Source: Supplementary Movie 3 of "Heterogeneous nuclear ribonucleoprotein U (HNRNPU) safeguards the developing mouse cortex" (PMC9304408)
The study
The authors remove the function of HNRNPU, an RNA-splicing and chromatin-organising protein, in the developing mouse cortex and ask what it does in neural progenitors and neurons.

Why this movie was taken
It is one of four recordings comparing no Cre with Cre driven by different promoters. Embryonic day 13 cortices carrying floxed Hnrnpu (fl/fl) were electroporated with a two-colour Cre reporter plus Tbr2::Cre, which drives Cre in intermediate progenitors; Cre truncates Hnrnpu. The brains were then dissociated and plated. Green (ZsGreen) marks electroporated cells whose reporter has not been excised; red (mCherry) appears after Cre excises the green cassette. Cells with both signals look yellow or orange. Single panel, spinning-disk confocal, started 24 h after plating; one image every 5 min for about 5 h (60 frames). Scale bar 50 µm; a clock is printed in the first frame.

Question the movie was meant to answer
Over several hours, how do cells that show the red reporter behave, compared with green-only cells in the same field?

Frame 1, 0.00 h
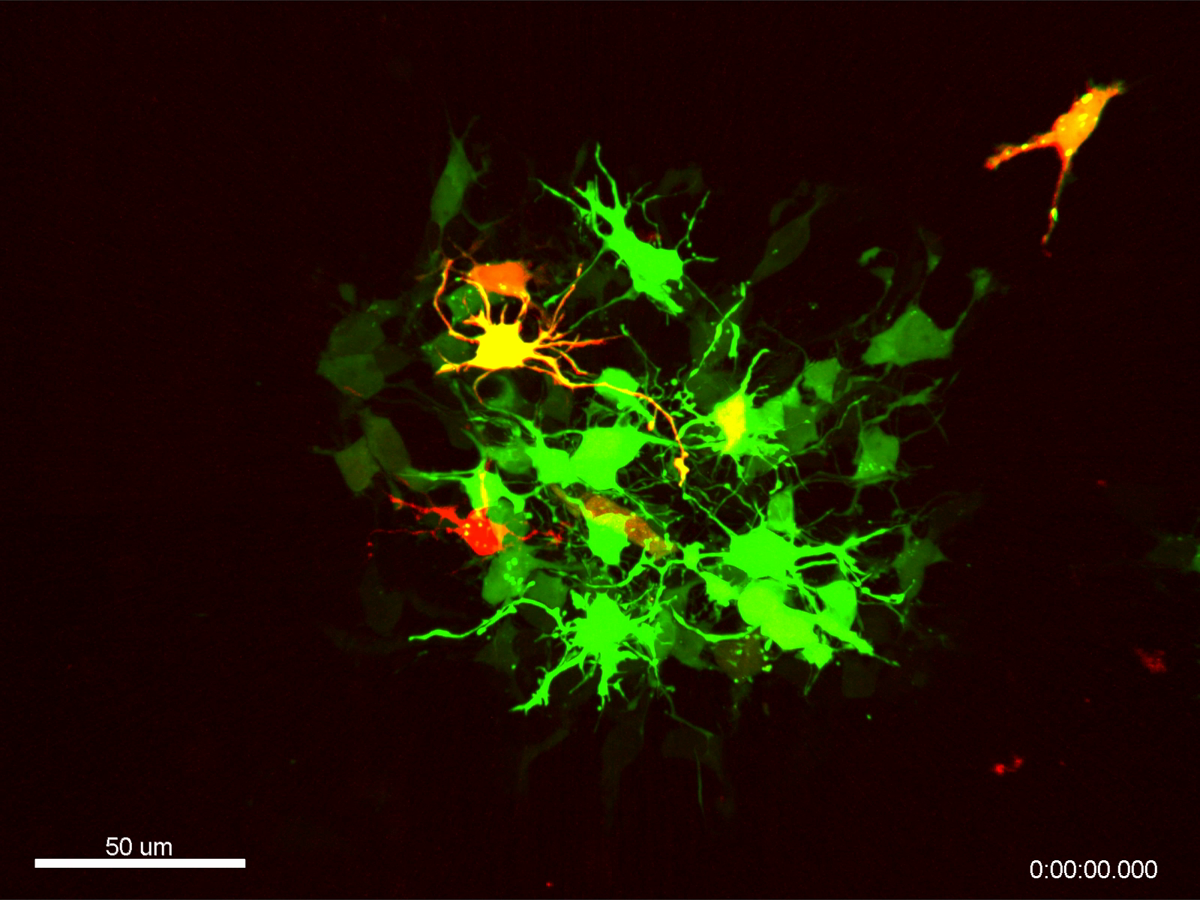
Dissociated embryonic cortical cells have regrouped into a cluster about 150 µm across, held in a mesh of neurites. In the E13 cortex, radial glia produce Tbr2-expressing intermediate progenitors, which divide to yield neurons. HNRNPU supports this lineage by regulating splicing and chromatin organisation. Here Tbr2::Cre should truncate Hnrnpu in intermediate progenitors, and their neuronal daughters inherit the deletion. The movie asks whether these cells survive and keep their processes as well as neighbours without reporter excision. mCherry reports Cre activity, not HNRNPU loss itself, and existing protein may outlast the gene.

Most labelled cells express only ZsGreen, at widely varying levels, probably because they took up different plasmid doses. Many have intact somata and branched processes. A handful are mCherry-positive, most still carrying ZsGreen, which fits recent excision with lingering protein or unexcised plasmid copies. One has many neurites and a longer process ending in a growth-cone-like swelling, so it looks like a differentiating neuron. An mCherry-dominant cell at the cluster's edge contains ZsGreen puncta and has two outer processes, one thick and branched, the other thin and beaded; an isolated double-positive cell also has puncta. These may be early stress or simply lysosomal reporter. Fragments in the mCherry channel outside the cluster could come from earlier deaths of Cre-active cells, but dimmer ones also appear in the recording without Cre, so they do not count as evidence of it.

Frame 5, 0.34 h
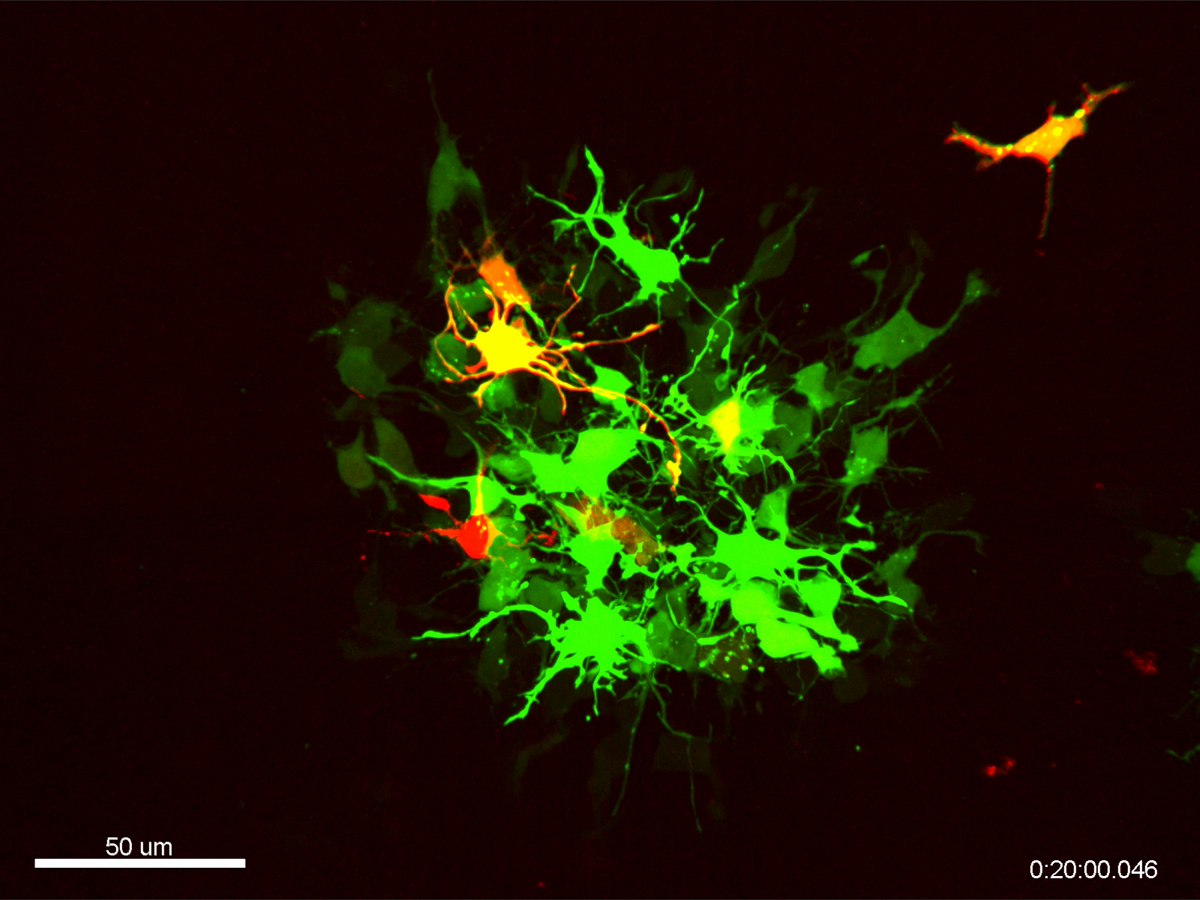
Cre-active cells are not yet behaving as a single group: most still remodel actively, while one is withdrawing a process. The isolated double-positive cell extends and branches a process toward the cluster, its soma shifts about 8 µm the same way, and its downward process thins. This polarised movement needs working actin and microtubules, so its puncta alone are weak evidence of stress. The bright double-positive neuron keeps its longest process nearly stationary, but a shorter neurite swells, shortens briefly, then thins and extends about 10 µm. This resembles the growth-cone-like actin waves of cultured hippocampal neurons, which briefly pull the tip back as they arrive; whether they promote net growth is disputed (PMC5741660).

The mCherry-dominant cell instead draws its thick, branched outer process into a compact swelling that stays joined to the soma by a fine thread, while its separate thin, beaded process holds its place. Its soma is rounder but intact, so this could be ordinary retraction or early degeneration. The faint mCherry-positive cells in the cluster's centre look more lobulated, possibly blebbing, though overlap obscures them. ZsGreen-only neighbours also extend and retract processes, so motility alone does not separate the groups, and no mCherry-positive cell has clearly died.

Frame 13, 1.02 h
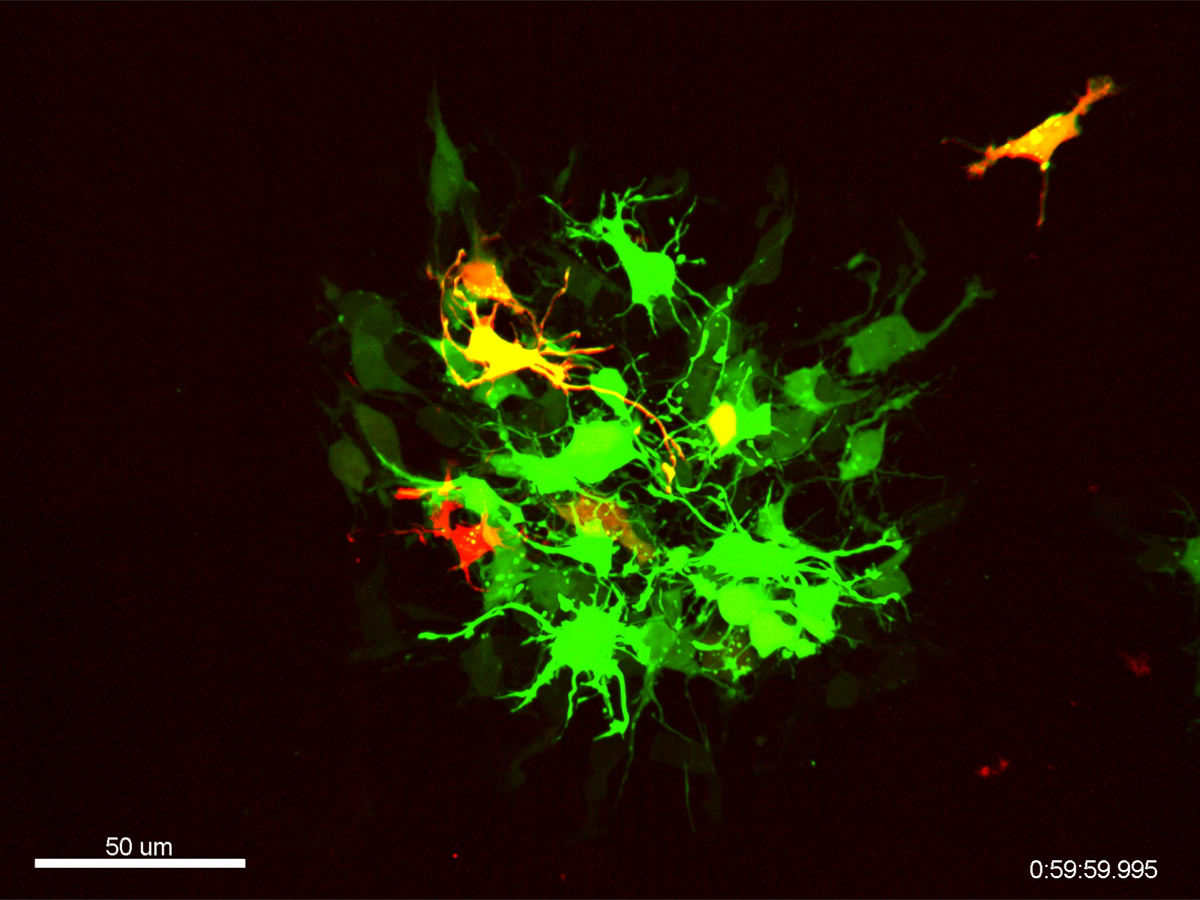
The mCherry-positive cells are still rebuilding their processes, and what looked like possible early degeneration in one was partly reversible. The mCherry-dominant cell starts a new downward process at about 0.6 h, re-extends a branched outer process from its compact swelling by about 0.7 h, and its soma becomes angular. That favours ordinary retraction; its thin, beaded process also persists almost unmoved, so beading here is not a sign of imminent loss, although stress is not excluded.

The isolated double-positive cell withdraws its cluster-facing process to a thin strand and a short fan and broadens its opposite tip, so the earlier advance was probing rather than committed migration. The bright double-positive neuron loses much of its recently extended neurite and its soma elongates as fewer, thicker neurites remain. Its longest process sends a fine tip forward by about 0.76 h, then pulls it back while the swelling holds, probably a growth cone failing to stabilise its advance.

ZsGreen-only neighbours also withdraw thick processes and grow others, so this turnover cannot yet be attributed to HNRNPU loss. The central mCherry-positive cells persist without clear fragmentation.

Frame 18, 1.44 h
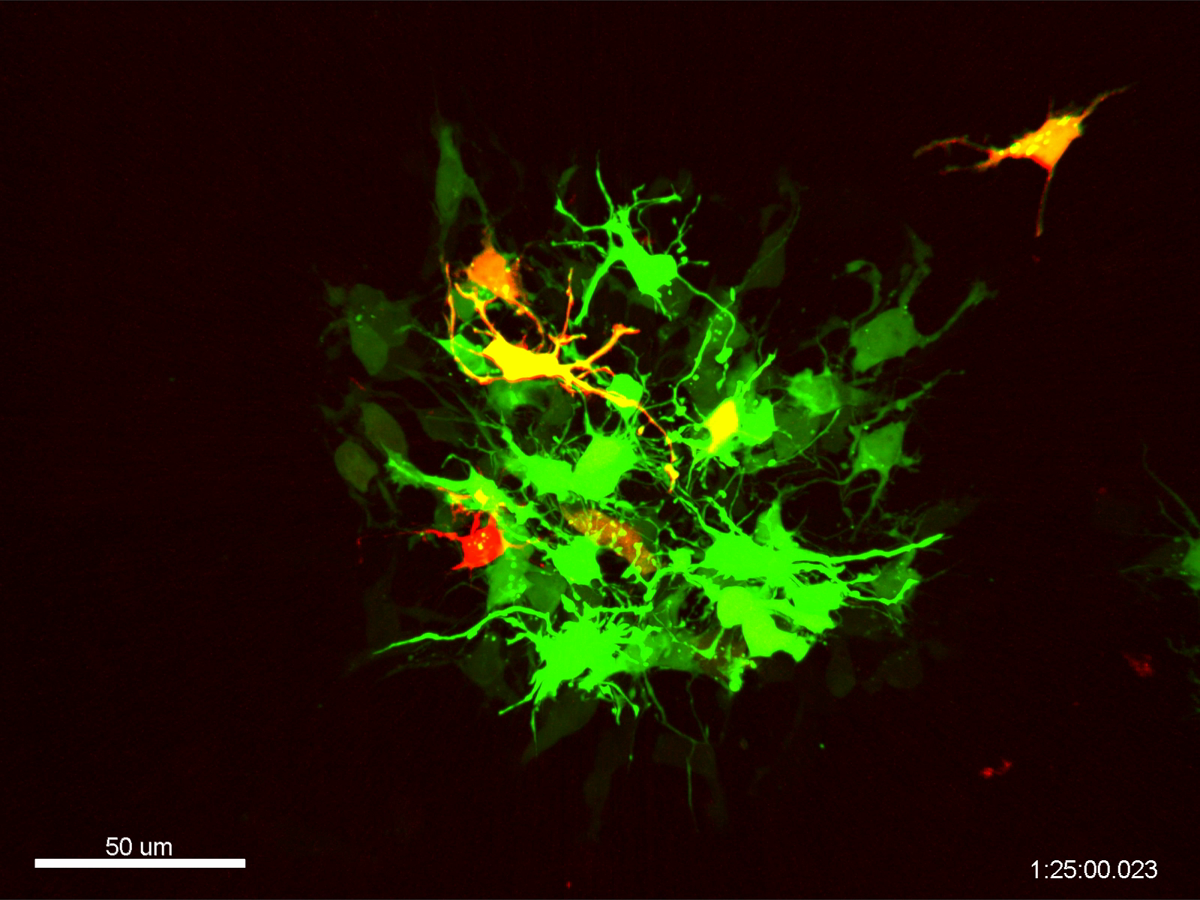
The mCherry-positive cells are beginning to diverge, although none has clearly died. The mCherry-dominant cell breaks its thick outer process into thin looping branches and draws most of them in, keeps its downward process until about 1.36 h, then withdraws that too, leaving a compact soma with short projections and its long-standing beaded process. This second withdrawal revives the question of stress, but its unfragmented soma and earlier recovery still allow ordinary retraction, perhaps driven by actomyosin contraction.

The isolated double-positive cell thins its broad outer tip and re-extends a branched process toward the cluster by about 7 µm, mostly in the last 5 min. The bright double-positive neuron's soma shifts about 6 µm toward its longest process while the distal swelling stays put, suggesting nuclear or somal translocation along an anchored process. Another neurite thickens and forks into a growth-cone-like tip.

ZsGreen-only neighbours likewise extend processes by about 10 µm and retract others, so Cre activity has not abolished outgrowth. The central mCherry-positive cell looks more granular but remains intact.

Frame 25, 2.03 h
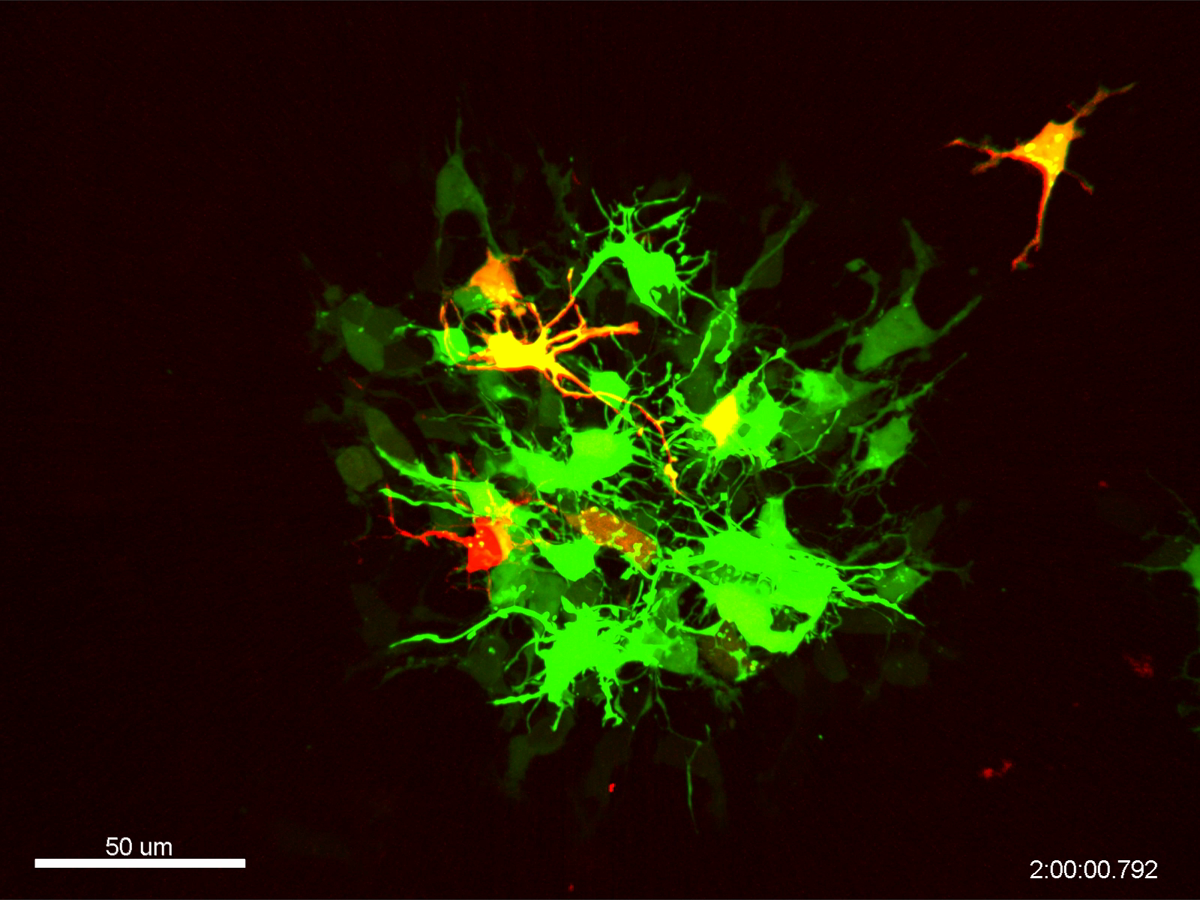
The mCherry-dominant cell recovers a second time, which weakens degeneration as the reading of its last withdrawal. By 1.78 h its soma has sent out two thin downward processes, the longer reaching about 20 µm, and these shorten again by about 1.95 h. It meanwhile sends one process past its ZsGreen neighbour and extends a curved outer process to roughly 27 µm by 1.95–2.03 h. Such growth needs cytoskeletal assembly and membrane supply, so its retractions look like cycles of exploration, though stress is not excluded.

The isolated double-positive cell switches direction: its cluster-facing side arm shortens by about 8 µm while its downward process thickens and lengthens by a similar amount, perhaps through competition for shared cytoskeletal material. In the bright double-positive neuron, the forked neurite shrinks, then regrows to its former length with a blunt tip. A thickening advances along its longest process and thins out near the nearly fixed distal swelling, resembling a growth-cone-like wave; its soma stops advancing.

ZsGreen-only neurons also withdraw long processes and sprout short branches. The granular central cell persists, so no mCherry-positive cell has clearly died.

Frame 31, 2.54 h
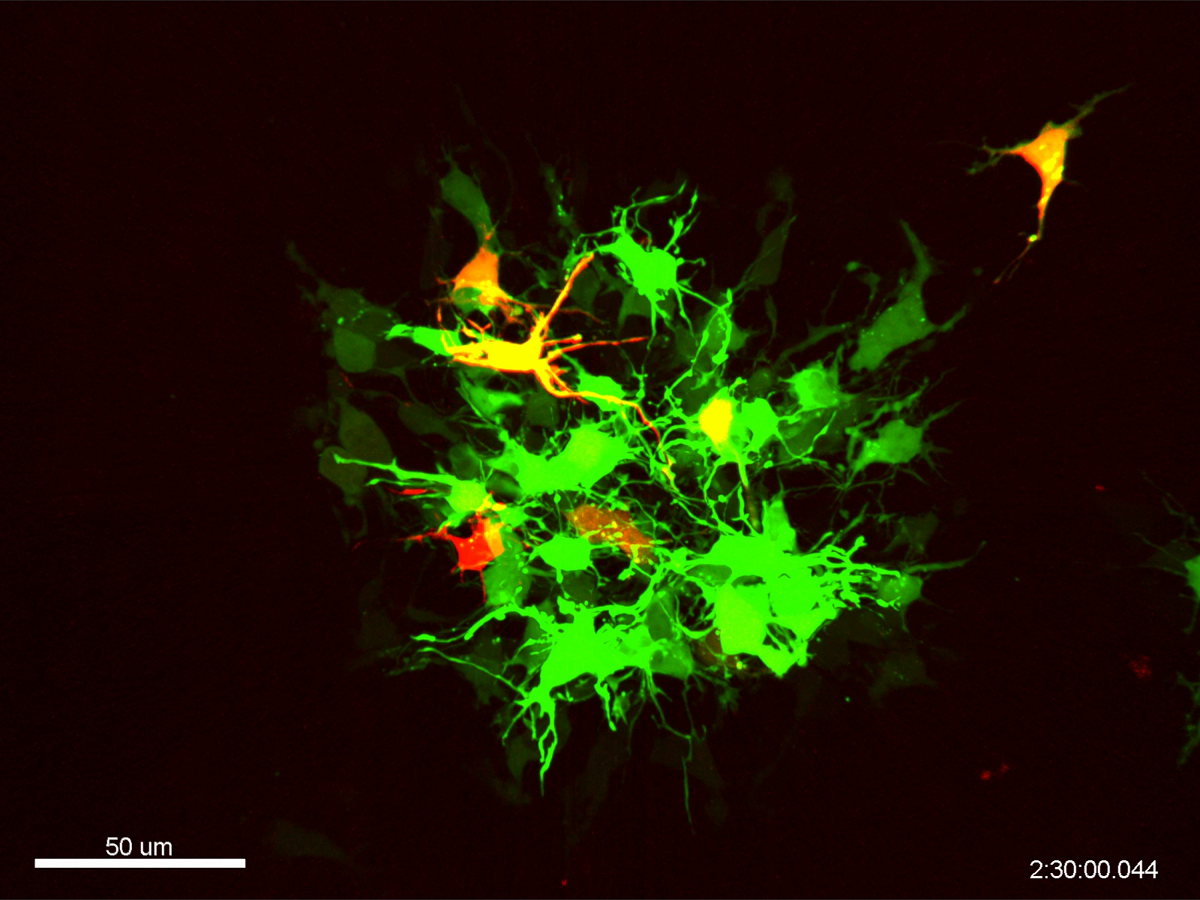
The mCherry-positive cells keep cycling between retraction and outgrowth, and none has clearly died. The mCherry-dominant cell collapses its curved outer process within about 10 min, then regrows part of it by 2.3 h and by about 2.4 h has a second thin strand running along a ZsGreen-only neighbour's process. This third withdrawal and rebound favours reversible exploration over progressive degeneration.

The bright double-positive neuron shifts its growth between neurites. Its formerly blunt, forked neurite thins to a shaft, while a neighbouring one swells, then thickens and advances roughly 10 µm, mostly after 2.4 h, again resembling a growth-cone-like wave. The distal swelling on its longest process shrinks as the proximal shaft thickens, so material may be redistributed, and this presumptive axon is not steadily elongating.

The isolated double-positive cell withdraws its side arm to a faint thread and sends its downward process several micrometres further toward the cluster as a thin, beaded strand. The thinning could mean early stress, but the strand advances and the soma stays intact, so exploration fits better.

One ZsGreen-only neighbour loses a thick process while another extends a forked one by about 15 µm, so turnover still does not separate the groups.

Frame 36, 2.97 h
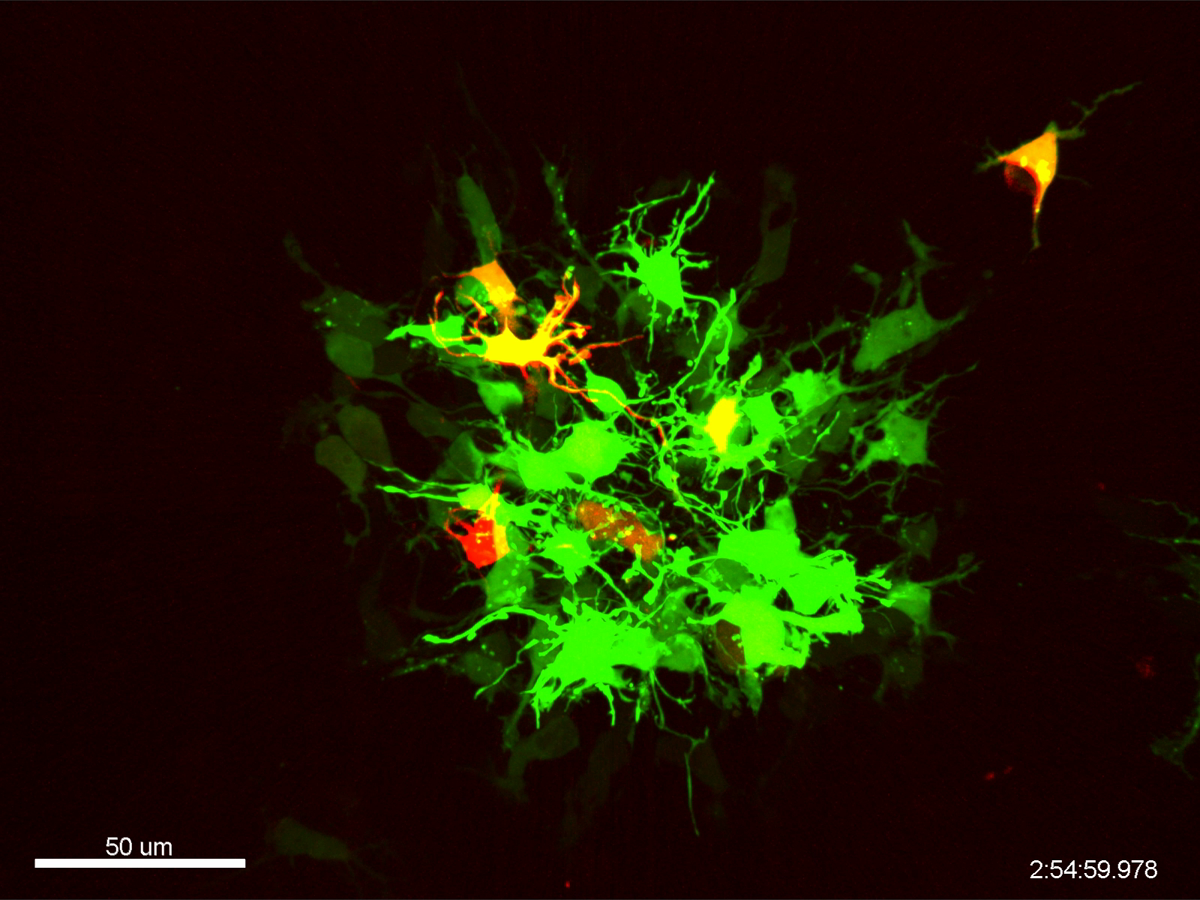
The bright double-positive neuron switches from growing a few neurites to branching. Its recently advanced neurite swells at the base by 2.6 h, thins beyond that by 2.8 h, then sprouts side branches as it shortens by roughly 8 µm. The swelling may be another growth-cone-like wave, with actin-driven sprouting diverting material from the tip. Its longest process repeatedly thickens and thins, and the distal swelling dissolves into a faint, beaded strand that reaches about 7 µm beyond the earlier tip. The presumptive axon has therefore lost calibre, not length. Immobile fragments outside the cluster have also lost about two-thirds of their mCherry-channel signal since the start, so faint mCherry alone is not evidence of withdrawal.

The mCherry-dominant cell withdraws its outer and downward processes a fourth time, and by 2.97 h has regrown only a thin outer arm of about 10 µm and a process rising past its ZsGreen neighbour. The isolated double-positive cell's beaded strand briefly reappears at 2.88 h, then shortens again. A thin mCherry-rimmed lobe now flanks its soma, possibly a ruffle or vacuole. Both cells remain unfragmented.

A ZsGreen-only neuron loses about 15 µm of process within 10 min, so fast retraction is still not specific to Cre-active cells.

